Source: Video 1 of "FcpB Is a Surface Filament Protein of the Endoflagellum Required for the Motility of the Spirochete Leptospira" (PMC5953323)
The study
The authors screened random transposon mutants of the spirochete Leptospira biflexa, a free-living, non-pathogenic species, and picked one with a disrupted gene of unknown function. They compare wild type, mutant and complemented mutant for cell shape, movement and the periplasmic flagella, which lie inside the cell envelope, one attached at each cell pole.

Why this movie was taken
It is the wild-type reference (label WT in the frames) for matching movies of the mutant and the complemented strain. Live cells from late-log culture were placed in liquid medium made viscous with 1% methyl-cellulose, under a sealed coverslip, and filmed by dark-field microscopy with a 100x oil objective, focused 5–10 µm below the glass. There is no fluorescent marker: objects that scatter light look bright on black. Single panel, 33 ms exposures every 125 ms; the printed clock runs from 0.738 to 8.741 s. Scale bar 10 µm. The paper does not identify the round bright spot low in the field.

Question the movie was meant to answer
What shape do the cell body and its two ends take over time, and how, if at all, does the cell change position?

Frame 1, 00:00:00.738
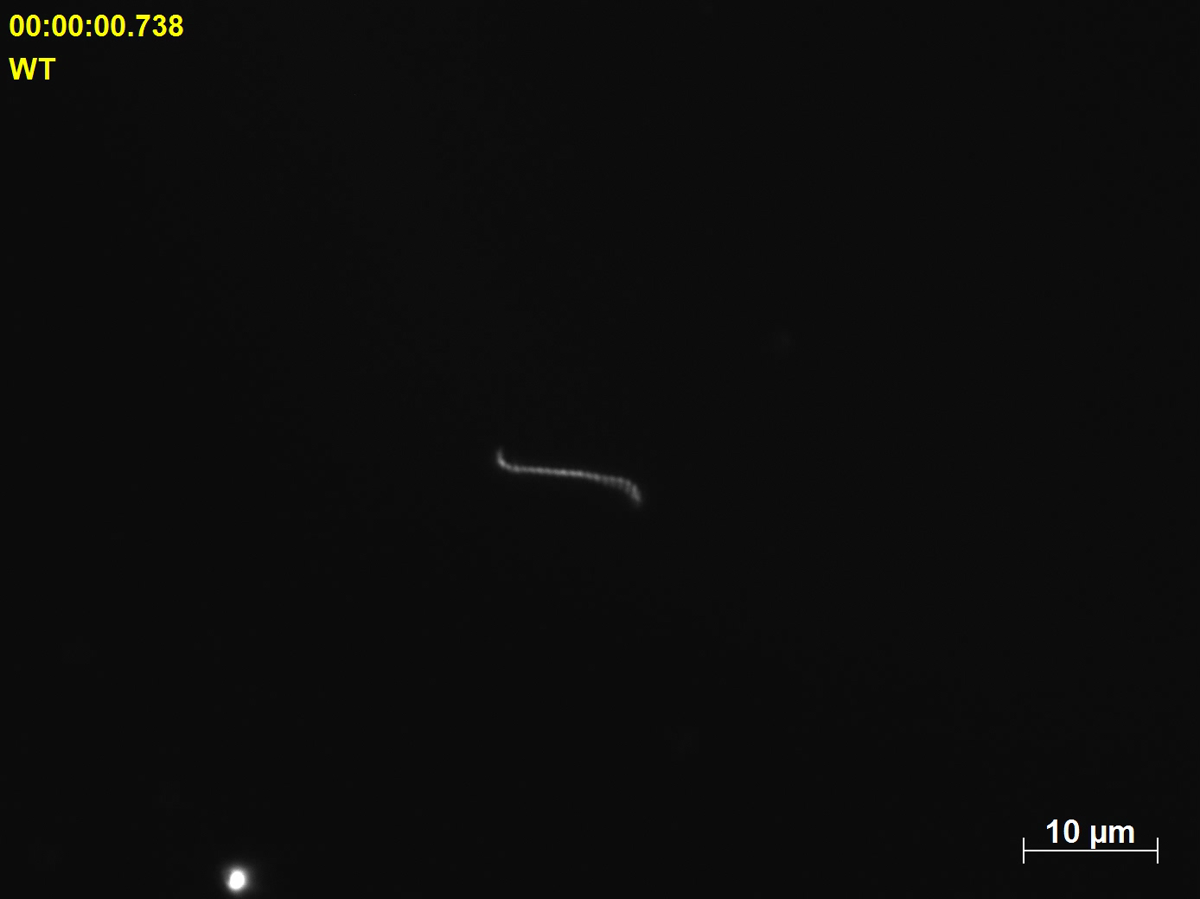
This wild-type Leptospira cell is a thin, flexible spirochete driven from inside its own envelope. A peptidoglycan-backed cell cylinder is wound into a fine helix, and one short periplasmic flagellum, anchored to a rotary motor at each pole, lies between that cylinder and the outer membrane. From other work, the stiff, coiled flagella bend the cell ends into a hook or a wider spiral. Motor rotation makes these ends gyrate, while the cylinder counter-rotates and bores through the medium like a screw. A translating cell typically leads with a spiral end and trails a hook; matching ends usually mean little net travel. Methyl-cellulose resists slippage of the coils, so rotation should convert to movement more effectively. The movie sets the normal standard of end shape and travel for judging the mutant.

Here the cell spans about 10–11 µm, and its regular beaded scattering reports the tight body helix along a nearly straight midsection. Both ends are bent, in opposite directions: one into a short, sharp crook, the other into a broader curve with its coils visible, so both flagella are probably shaping their poles. The crook looks hook-like, but one projected image cannot firmly separate hook from spiral, or show whether the cell is rotating or travelling.

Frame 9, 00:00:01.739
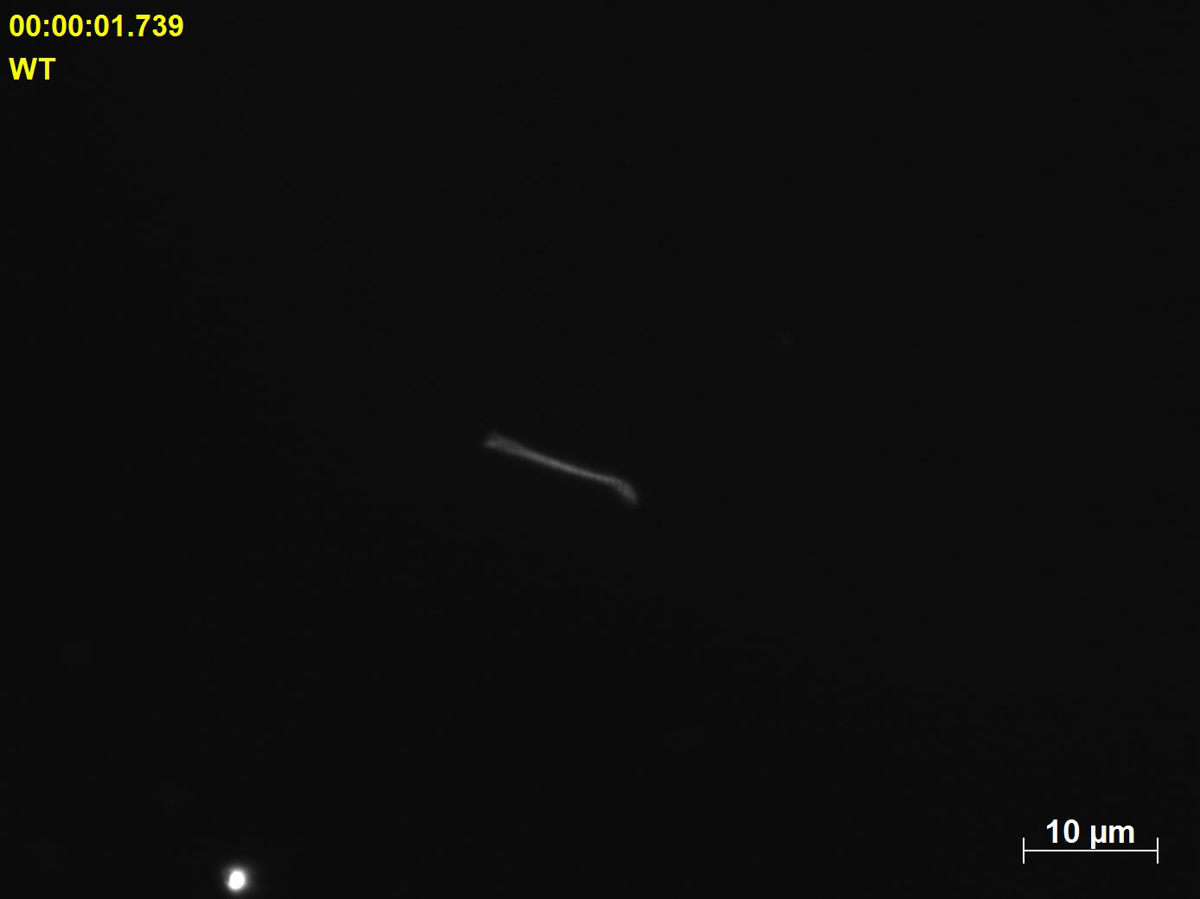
The wild-type cell is actively turning its ends but hardly travelling until the very end of this interval. Each bent end appears on one side of the body axis, then the other, and at clock 1.114 both look straight with bright tips, as expected when bends point along the line of sight. If the cell were rigid, two bends seen end-on together would lie in one plane and keep one relationship as the cell turned. Instead they lie on the same side at 1.239 and on opposite sides at 1.364, so the poles probably gyrate semi-independently, each driven by its own flagellar motor.

The midsection stays fairly straight and tilts by about 8°, and the cell's centre moves no more than about 0.1 µm until 1.614. The end first read as a broader curve also looks like a short hook in sharper views, so matching ends with opposing thrusts may explain the stall. By 1.739 the body's beading has smeared, one end has fanned out and the cell has advanced about 0.65 µm along its axis toward that flared end. The blur therefore arrives with the first travel, which favours faster rolling of the cylinder over defocus. Sampling is too sparse to give rotation rate or handedness.

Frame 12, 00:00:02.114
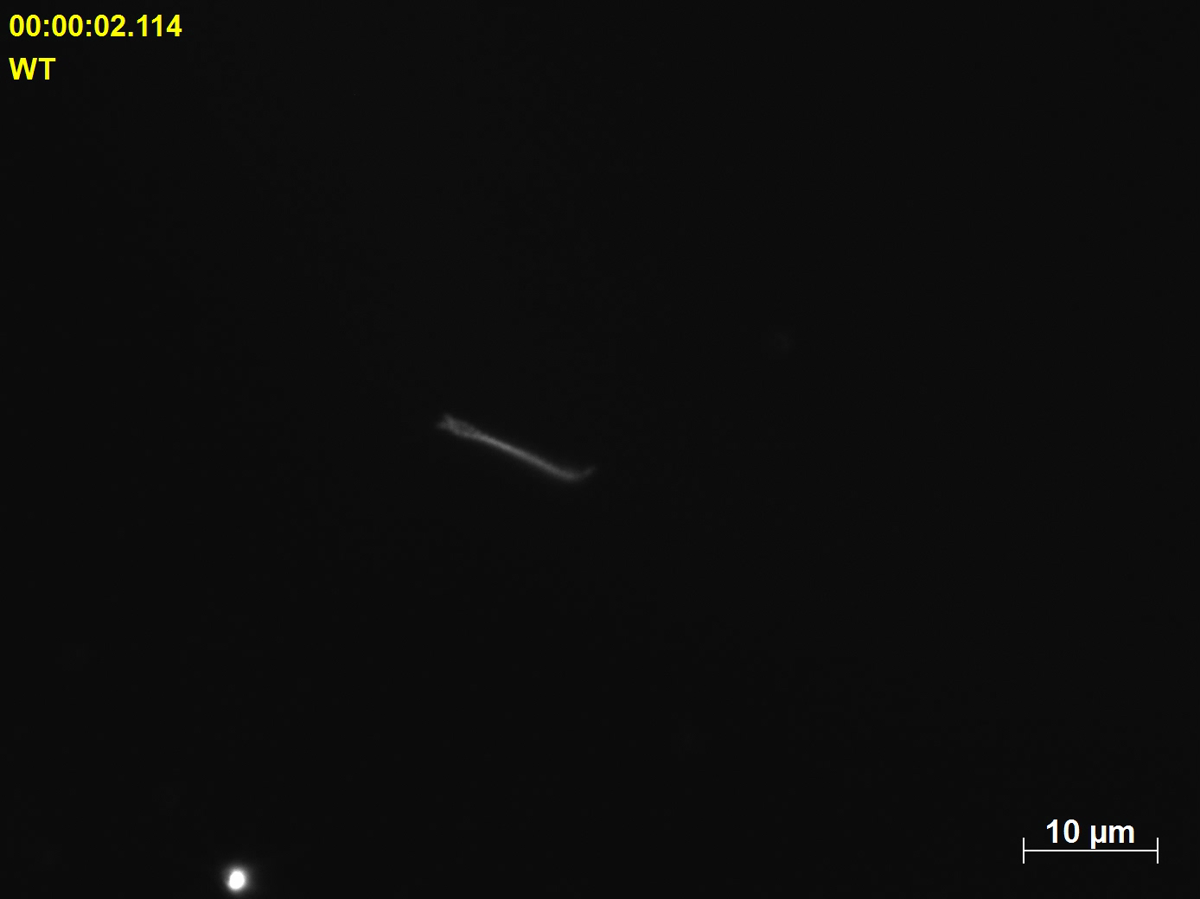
The wild-type cell is now swimming along its own axis, after first turning in place. It advances about 3.8 µm in 0.375 s, averaging roughly 10 µm/s and speeding up from about 9 to 12 µm/s, while the round spot stays put, so this is propulsion rather than drift.

The two ends now differ. The leading end stays flared through the interval, as expected if a spiral end sweeps out a cone within each exposure. Its persistence makes rotation a better explanation than defocus alone. The trailing end keeps a hook that lies on one side of the axis, looks nearly straight, returns to that side, then appears on the opposite side at 2.114, consistent with gyration.

This is the spiral-leading, hook-trailing arrangement known from other work to drive translation (PMC8837006). Probably one flagellar motor changed its direction of rotation, turning a hooked end into a spiral so that both ends push the same way, though the motors themselves are not visible. The midsection stays straight with its beading blurred, fitting a cylinder that rolls as it advances.

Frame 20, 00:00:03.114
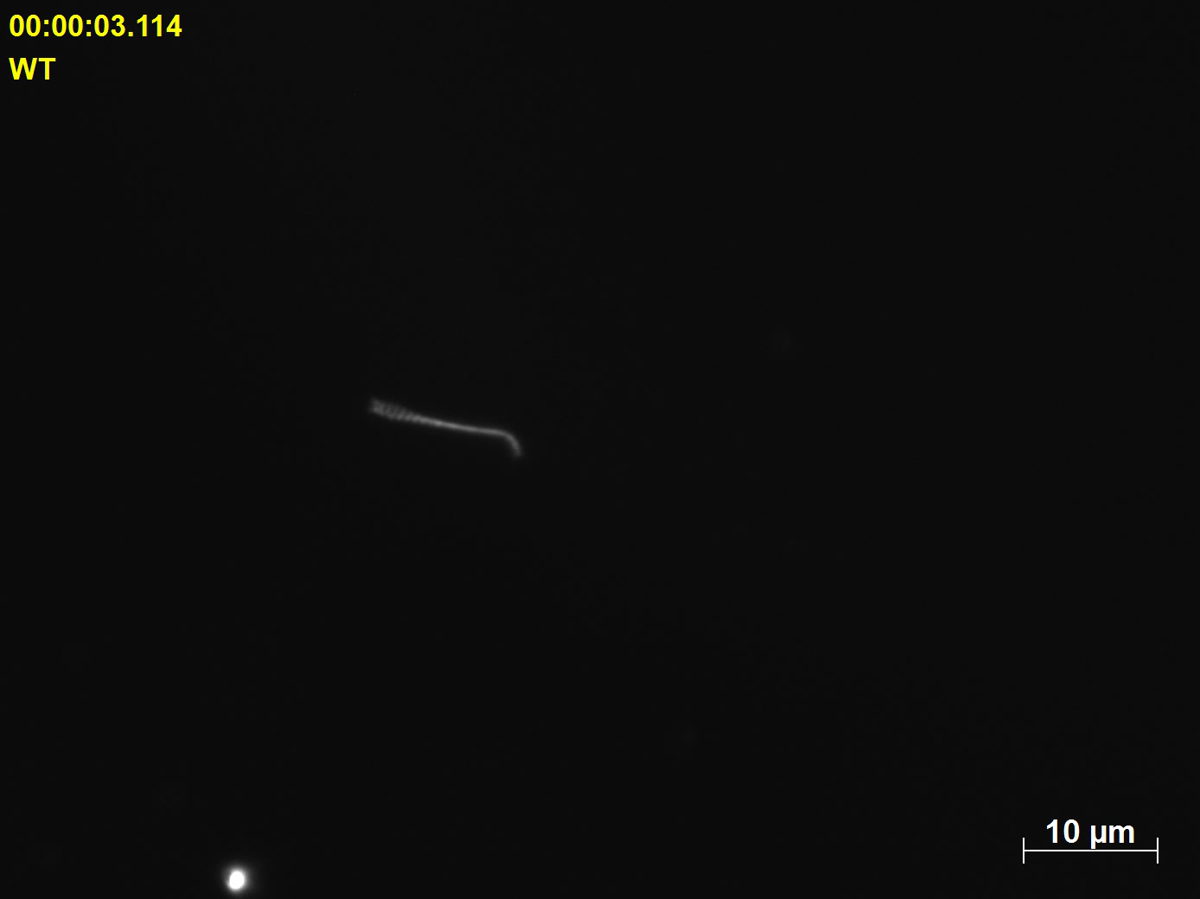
The wild-type cell swims, stalls for about 0.4–0.5 s, then resumes in the same direction, keeping the same leading end. Its centre advances about 5.3 µm over the second, but unevenly: it reaches about 13 µm/s just after 2.114, has nearly stopped by 2.489, creeps less than about 0.5 µm between 2.364 and 2.864, then swims at roughly 9 µm/s. Its axis swings back by about 8°.

The ends change with the travel. During the stall the leading end loses its flare and appears as a short bend, like the trailing one, and the body helix resolves into crisp beads, so the cylinder is probably rolling slowly or not at all. By 2.864 the flare is back, as travel resumes, and by 3.114 the beads have blurred along the midsection. At 3.114 the flare is banded while the trailing hook stays well defined, which further argues against defocus alone.

The leading motor may have briefly reversed, matching the ends so that their thrusts cancelled, or it may simply have slowed, showing a spiral end without smear; these frames cannot separate the two.

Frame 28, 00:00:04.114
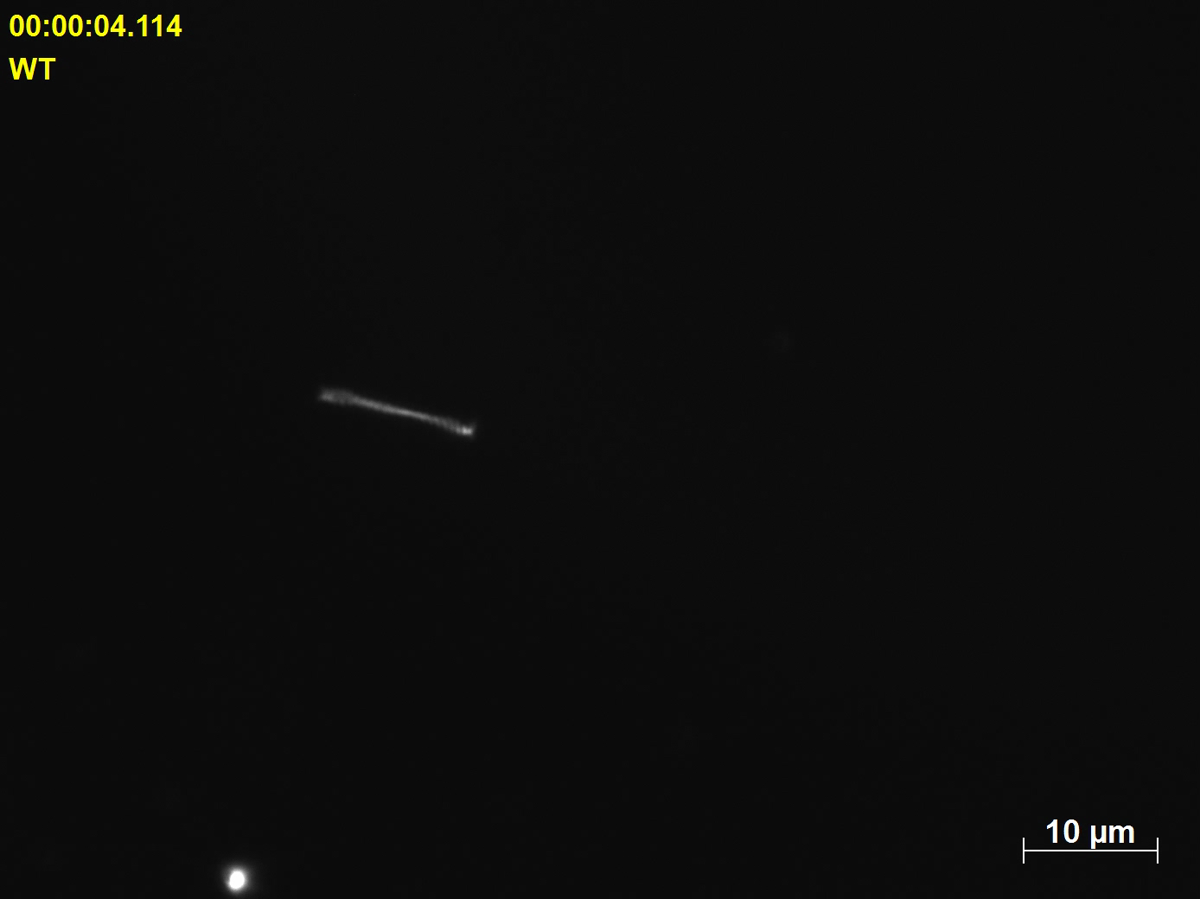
The wild-type cell stalls a second time, for about 0.5 s, then swims off again with the same end leading. Its centre coasts about 0.5 µm to 3.239, then stays put until 3.739, slipping back by at most about 0.4 µm. It then covers about 3.5 µm by 4.114, at roughly 9–10 µm/s.

The leading end changes with this stop and start. At 3.239 its flare opens into a doubled outline, probably the end moving or changing shape within one exposure. It then forms a distinct hook that lies on one side of the axis at 3.364, on the other at 3.489 and back on the first at 3.614, when the trailing hook lies on the same side. The beads are crisp at 3.614 and 3.739, so the cylinder is rolling slowly. By 3.864 the flare has returned, the beading has blurred and the cell is travelling.

Because the leading hook still changes sides during the stall, a true hook–hook state from brief motor reversal now seems likelier than a slowed spiral. Opposed thrusts would cancel until that end becomes spiral again, but motor direction remains unseen.

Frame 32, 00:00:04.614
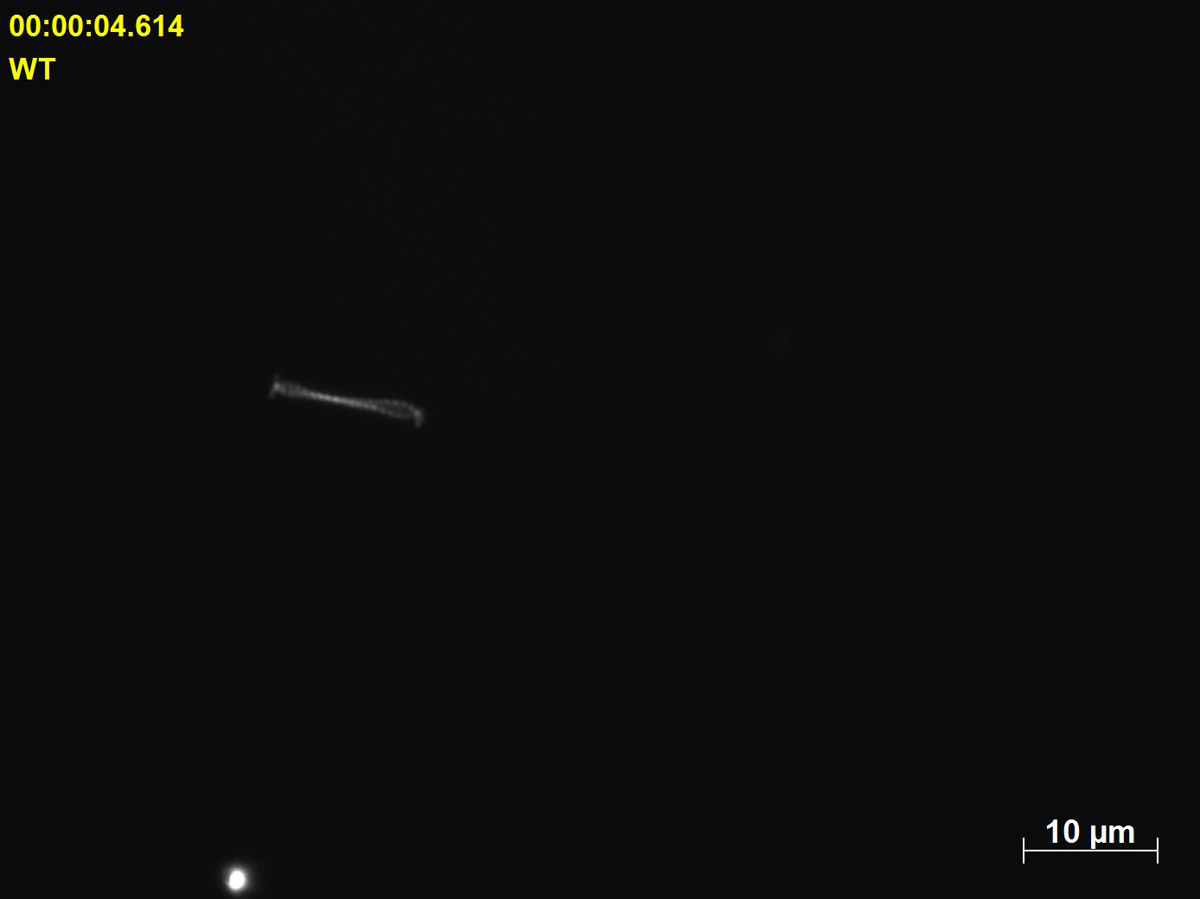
The wild-type cell keeps swimming in the same direction with the same end leading, advancing about 3.5–4 µm in 0.5 s. It averages 7–8 µm/s, with a possible slowing in the last step.

The trailing end's motion now varies strongly. It broadens into a banded flare at 4.239 and 4.364, stands out as a single sharp hook at 4.489, then opens into a doubled outline ending in a small hook at 4.614. A hook gyrating quickly would blur into such an envelope within one exposure, and the sharp view suggests that its sweep briefly slowed or paused. The leading end stays flared at 4.489, so the two ends need not turn in step, as expected if separate motors drive them.

Because the trailing end also flares, flaring alone cannot identify a spiral as earlier notes suggested; the hook at 4.489 still fits spiral-leading, hook-trailing travel. At 4.614 the leading tip gains a short transverse bar, probably marking its sweep, though an early shape change is possible.

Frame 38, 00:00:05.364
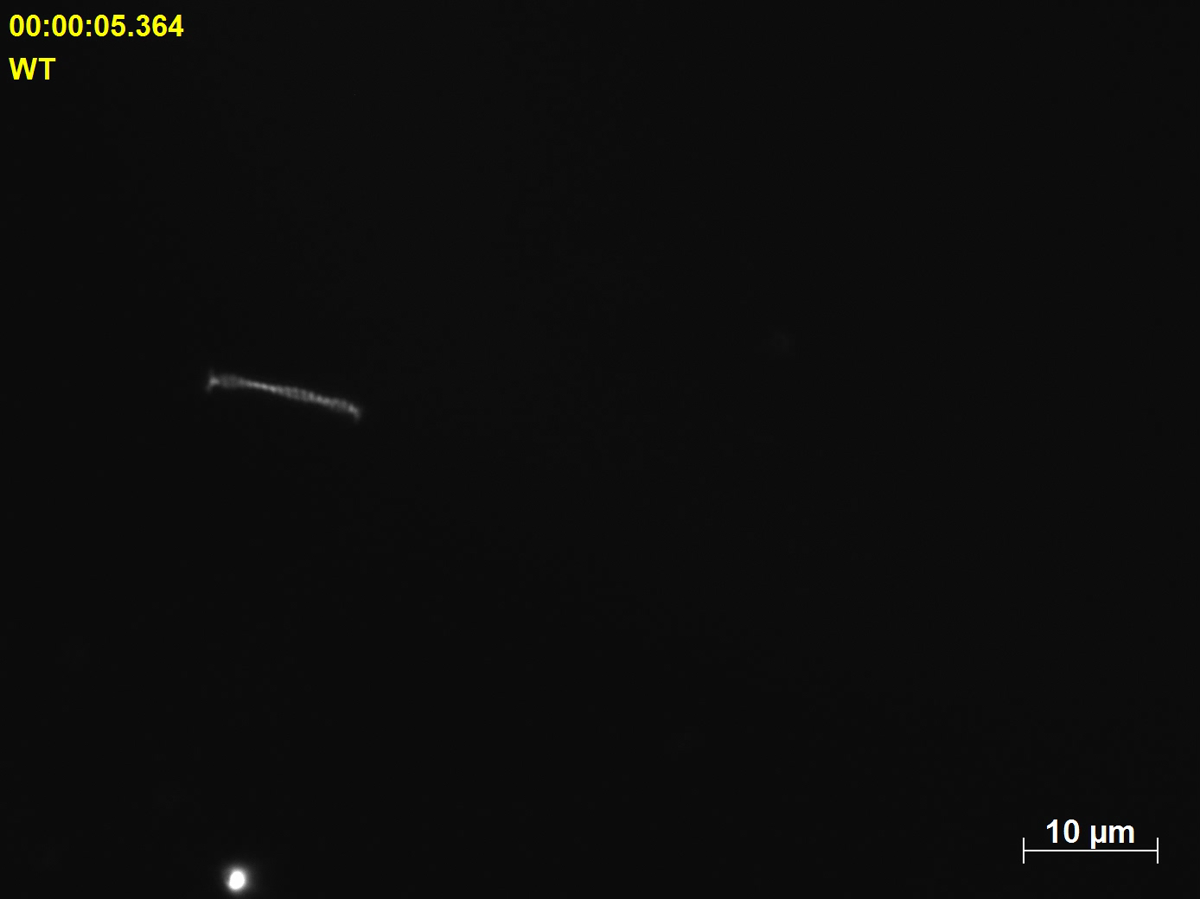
The wild-type cell falters briefly for a third time but keeps its polarity, advancing about 4.7 µm in 0.75 s with the same end leading. It slows to about 4 µm/s at 4.739, regains about 9 µm/s by 4.864, drops to 2–3 µm/s until 5.114, then recovers to 9–10 µm/s.

The deeper slowing again accompanies a change at the leading pole. At 4.989 the flare is gone, both ends bend as short hooks toward the same side, and the beads are crisp, so the cylinder is rolling slowly. By 5.114 the leading flare and blurred midsection have returned, just before travel recovers. A momentary hook–hook state with opposed thrusts fits, probably from a brief motor reversal or pause at the leading pole. The trailing hook changes sides between 4.864 and 4.989 and stays distinct at 5.239, so it remains hook-shaped while gyrating.

The leading tip's transverse bar disappears by 4.739 and reappears at 5.364 during travel, favouring a sweep mark over lasting shape change.

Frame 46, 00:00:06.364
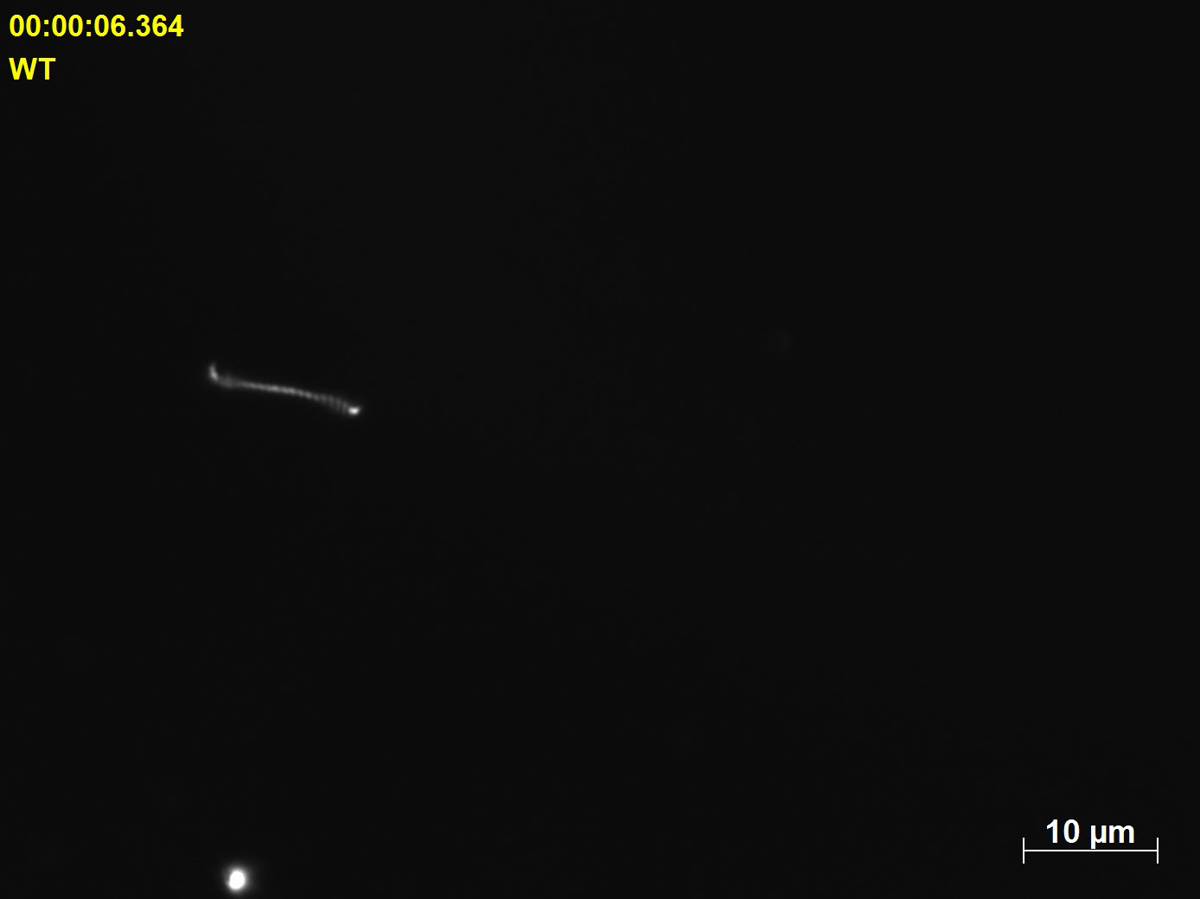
The wild-type cell now makes its longest stop since it began swimming, with its centre staying within about 0.3 µm for the whole second. The leading end is still banded at clock 5.489, but by 5.739 both ends are smooth hooks on opposite sides of the axis, giving the cell an S shape.

That shape barely changes through 5.989, and the beads stay crisp. A whole number of turns between frames could mimic stillness, but rapid rotation should smear the beads within an exposure, so gyration and rolling have probably almost stopped. Both motors may have paused, or hook–hook torques may nearly balance.

Turning then resumes without travel. At 6.114 the trailing hook has crossed to the same side as the leading one, which has not changed sides, so the poles turn semi-independently. At 6.239 both ends look straight with bright tips, probably bends seen end-on, and by 6.364 the leading hook has changed sides while the other tip remains bright. Opposed hook thrusts could explain this later stall, but the still phase shows that a stop need not involve continuous gyration.

